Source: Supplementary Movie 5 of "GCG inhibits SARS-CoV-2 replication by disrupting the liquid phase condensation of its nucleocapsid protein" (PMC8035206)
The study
The authors study N, a coronavirus protein involved in packaging the viral RNA genome. They ask how it behaves when it meets RNA, with purified protein and in human cells, and test chemicals that might interfere with it.

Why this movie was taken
It is part of the description of N in living cells. The cells are H1299, a human line engineered to make N fused to the green fluorescent protein mEGFP when doxycycline is added, and stimulated with 1 µg/ml poly(I:C), a synthetic double-stranded RNA analogue. Green is N-mEGFP; the RNA is not labelled in a separate colour here. The grey image appears to be transmitted light showing the cell outline. Single panel, 5 frames, with a red clock running from 00:37:45 to 00:41:45 (read as h:min:s), so about 1 min apart if evenly spaced. What time zero marks is not stated. No scale bar is visible in the frames supplied.

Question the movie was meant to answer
How does the green N-mEGFP signal inside a living cell behave over a few minutes, in number, shape and position?

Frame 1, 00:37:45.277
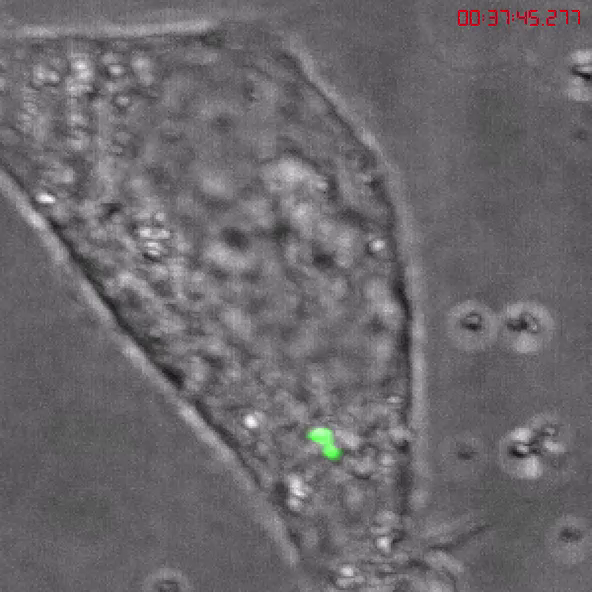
The SARS-CoV-2 nucleocapsid protein N packages the viral RNA genome: its folded domains and flexible, positively charged stretches bind RNA, and it self-associates, so many N molecules can be cross-linked through one long RNA. In other work, purified N mixed with RNA separates into dense, liquid-like droplets. Here an H1299 cell makes N-mEGFP on doxycycline induction and has been given poly(I:C), a double-stranded RNA mimic that could act as a scaffold for N and also trigger antiviral sensing. The movie asks whether N assemblies in living cytoplasm behave as fluids, which would fuse and round up, or as rigid clumps, which would touch and keep their shape.

At this point N is concentrated in one compact body in the granular cytoplasm toward the cell's narrowing end, apart from the smoother central region that probably holds the nucleus. The body has two lobes joined by a narrower waist, which could be two condensates caught fusing, one splitting, or two merely touching or overlapping in depth; a single frame cannot decide. No N signal shows elsewhere, but the display may hide a dilute pool. The cell is spread with an intact outline. Poly(I:C) is unlabelled, so its presence inside the body is an inference.

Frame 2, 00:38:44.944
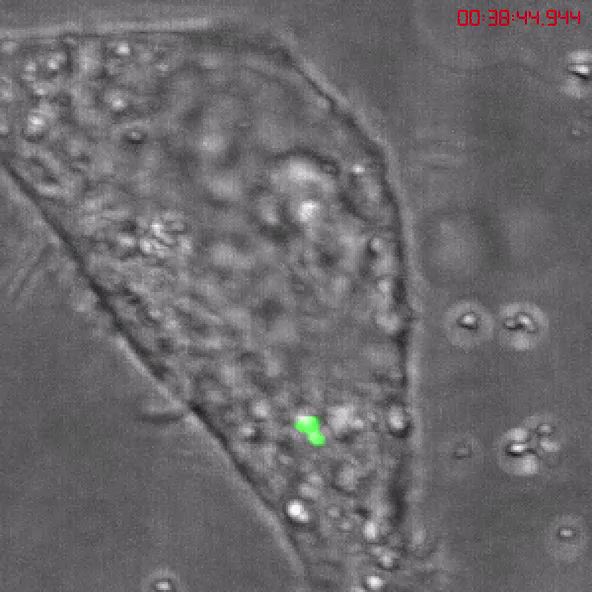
The two-lobed N assembly has begun to draw together while the cytoplasm carries it a short way as a unit. Both lobes are still recognisable, with a notch on each side between them, but the neck is shallower and the body about a tenth shorter, so its length has dropped from about twice its width to about 1.6 times. That is the direction expected if surface tension is pulling N-rich material into a curved neck, and it makes two merely overlapping or rigid, adhering bodies less likely. Focus has also changed, so part of the shortening could be a different view of the same pair.

The lobes keep nearly the same orientation as they shift together by about a third of the body's length, toward the nucleus and the cell's slanted side. Material outside the cell moves only about a fifth as far, so most of this movement is intracellular. The surrounding granules have rearranged, so cytoplasmic flow, crowding or motor-driven traffic could be moving the body; one step cannot separate these.

A low-viscosity droplet would be expected to round up within seconds, so lobes that persist for a minute suggest slow, viscous fusion or a partly gel-like N–RNA network. No second N body has appeared.

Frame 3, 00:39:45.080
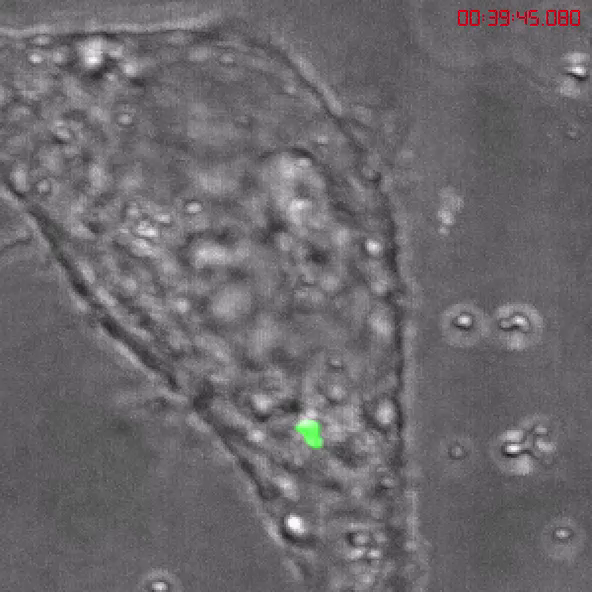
The two N lobes go on merging: the waist between them has mostly filled in, leaving a slight notch, and the body has become a shorter, wedge-like mass with a broad upper end and a blunt lower tip. If so, N–RNA material is flowing into the neck, where surface tension pulls hardest because the surface is most sharply curved. This favours viscous, liquid-like coalescence and further weakens the idea of two rigid bodies merely adhering. The lobes were already joined two minutes ago, yet the body is still about one and a half times as long as wide, so relaxation is slow, perhaps because many N–RNA contacts must break and re-form.

A tilt of the pair toward the viewing axis could also shorten the body and hide the waist, so fusion is probable rather than proven. Focus is a weaker explanation this time, because particles outside the cell look nearly the same as a minute ago. The body has barely travelled while nearby granules rearranged. It remains the only N assembly visible.

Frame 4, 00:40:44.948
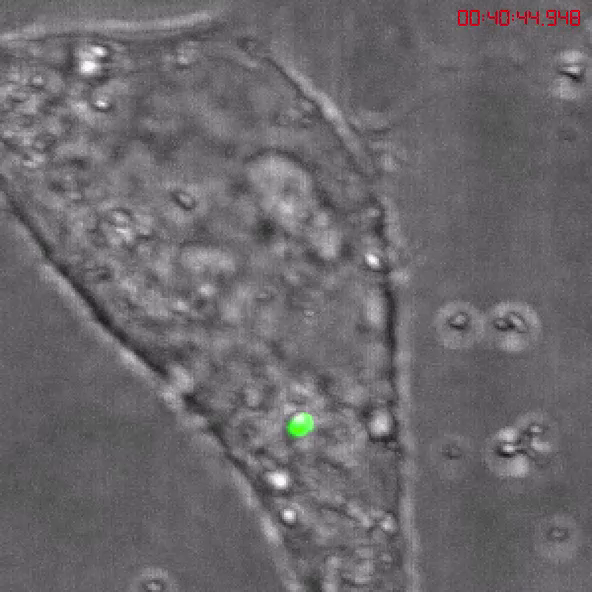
The two N lobes have become one smooth, slightly oval body, as expected if N–RNA condensates coalesce and surface tension rounds the product. The lower tip seen a minute ago is gone, and the body is now only about 1.3 times as long as wide. Its visible area is about 1.4 times that of the first frame's upper lobe alone, so the second lobe was probably absorbed rather than lost. Focus has moved back close to the plane of the first frame, where both lobes showed clearly, so one lobe leaving focus is now a poor explanation. An end-on view of the pair remains possible.

The joined pair has taken between two and three minutes to become near-round, plus any contact time before the movie opens, so N and its partners can rearrange, though slowly. This makes a rigid or strongly gel-like network less likely. The slight remaining elongation lies nearly at right angles to the original pair, suggesting some rotation or squeezing by surrounding cytoplasm. Once drift is allowed for, the body moved about a quarter of its own length, toward the nucleus and the slanted side. No separate N fragment appeared.

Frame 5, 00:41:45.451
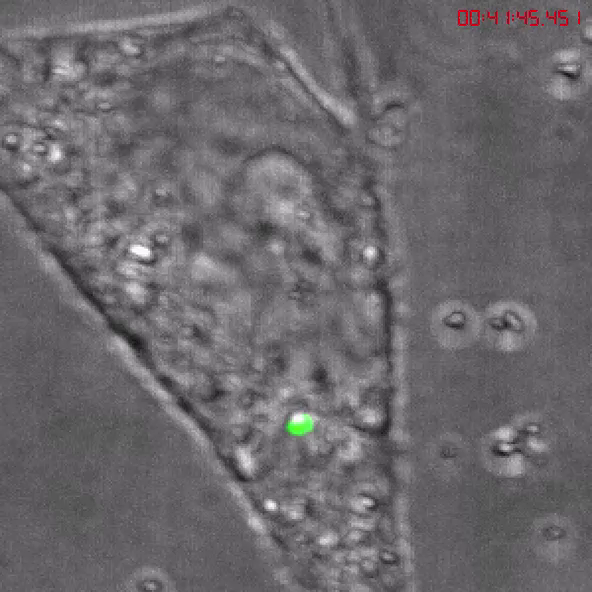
The merged N body has stayed a single compact condensate for another minute, as expected of a fusion product near its relaxed shape. No waist or second lobe has reappeared. A tilted pair tumbling in the cytoplasm might have shown its two lobes again, so this modestly strengthens the case for coalescence, although one more time point cannot exclude an end-on view. The outline is still slightly oval. It looks a little flatter mainly because a pale patch covers its upper side; with that patch counted, the shape and size are close to those a minute ago. The patch is transmitted light, from a dense granule lying against the condensate or from the condensate itself bending light, so it does not show a separate N compartment.

The body hardly moved while granules around it rearranged and the cell margins reshaped, so the cell remains active. The condensate may be held back by its size, crowding or tethering. Over four minutes, N went from two joined lobes to one rounded body, suggesting a slow, viscous fluid; its RNA content and molecular exchange remain untested here.

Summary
SARS-CoV-2 N binds RNA and associates with itself, so many weak contacts can gather it into a condensate. In this H1299 cell, N-mEGFP forms one visible assembly in the granular cytoplasm beside the probable nucleus. At 37:45 it has two lobes joined by a waist and is about twice as long as wide. By 38:44 the lobes are still distinct but the neck is shallower and the body shorter. By 39:45 the waist has mostly filled and the body is wedge-shaped. By 40:44 it is one smooth, slightly oval body, about 1.3 times as long as wide, and it stays compact at 41:45. Flow of N-rich material into the curved neck, driven by surface tension, is the simplest explanation. It would mean that contacts inside the assembly can break and re-form.

Once drift is allowed for, the assembly moves by less than half its original length, mostly toward the nucleus and mainly before it is fully round. About two thirds of its apparent sideways movement is shared by particles outside the cell and is not cellular. Granules keep rearranging and the cell margin keeps changing, so the cytoplasm remains active.

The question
The movie answers this partly. The number of visible N assemblies stays at one, but its two lobes become a single rounded body: 37:45 and 38:44 show the joined lobes drawing together, 39:45 the intermediate, and 40:44 and 41:45 the rounded product. Its position changes little. This supports slow, liquid-like coalescence and argues against a rigid clump. Focus varies, but the first frame and the last two lie near the same plane, so defocus alone does not explain the change. With one event, minute spacing and one focal plane, a tilted pair cannot be fully excluded. The movie does not show the lobes meeting, whether RNA is inside, or whether N exchanges with the cytoplasm.

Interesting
First, rounding takes two to three minutes after the first frame, plus unseen contact time. Other protein condensates of 3 µm radius fuse in about 0.03 to 2 s (PMC8514506), but droplets of N with unstructured RNA take about 90 s, and N with long viral RNA forms solid-like bodies that do not fuse (PMC8553124). Slowness need not mean that N is immobile: in this study's photobleaching movie, a two-lobed N body under the same poly(I:C) treatment regains much of its signal within about 26 s while hardly changing shape. N molecules may therefore move quickly while bound RNA, low surface tension or partial gelation holds the shape. I am fairly confident of the slowness if this is fusion. Faster volumetric imaging, and fusion timing and photobleaching on the same body with different RNA lengths, would test it.

Second, the final body is roughly the size expected if both lobes were pooled, within about a fifth. That would favour absorption over dispersal. Confidence is low, because the signal is saturated and depth is unknown. Integrated three-dimensional fluorescence before and after fusion would test it.

Third, the only visible N body sits near the nucleus and nearly stops moving while granules around it rearrange. It could be tethered or caged, for example by cytoskeleton or near the centrosome, and might be the product of earlier fusions. It might also include host stress-granule components, since N condensates in another cell line recruit G3BP1 (PMC7820290). This is speculative, since the steps are few and other N may be hidden: in this study's companion cell movie, with viral RNA, a diffuse N pool fills the cytoplasm around the foci, and none shows here. Tracking with labelled G3BP1, microtubules and centrosomes, with and without nocodazole, and longer imaging with a wider intensity range would help.

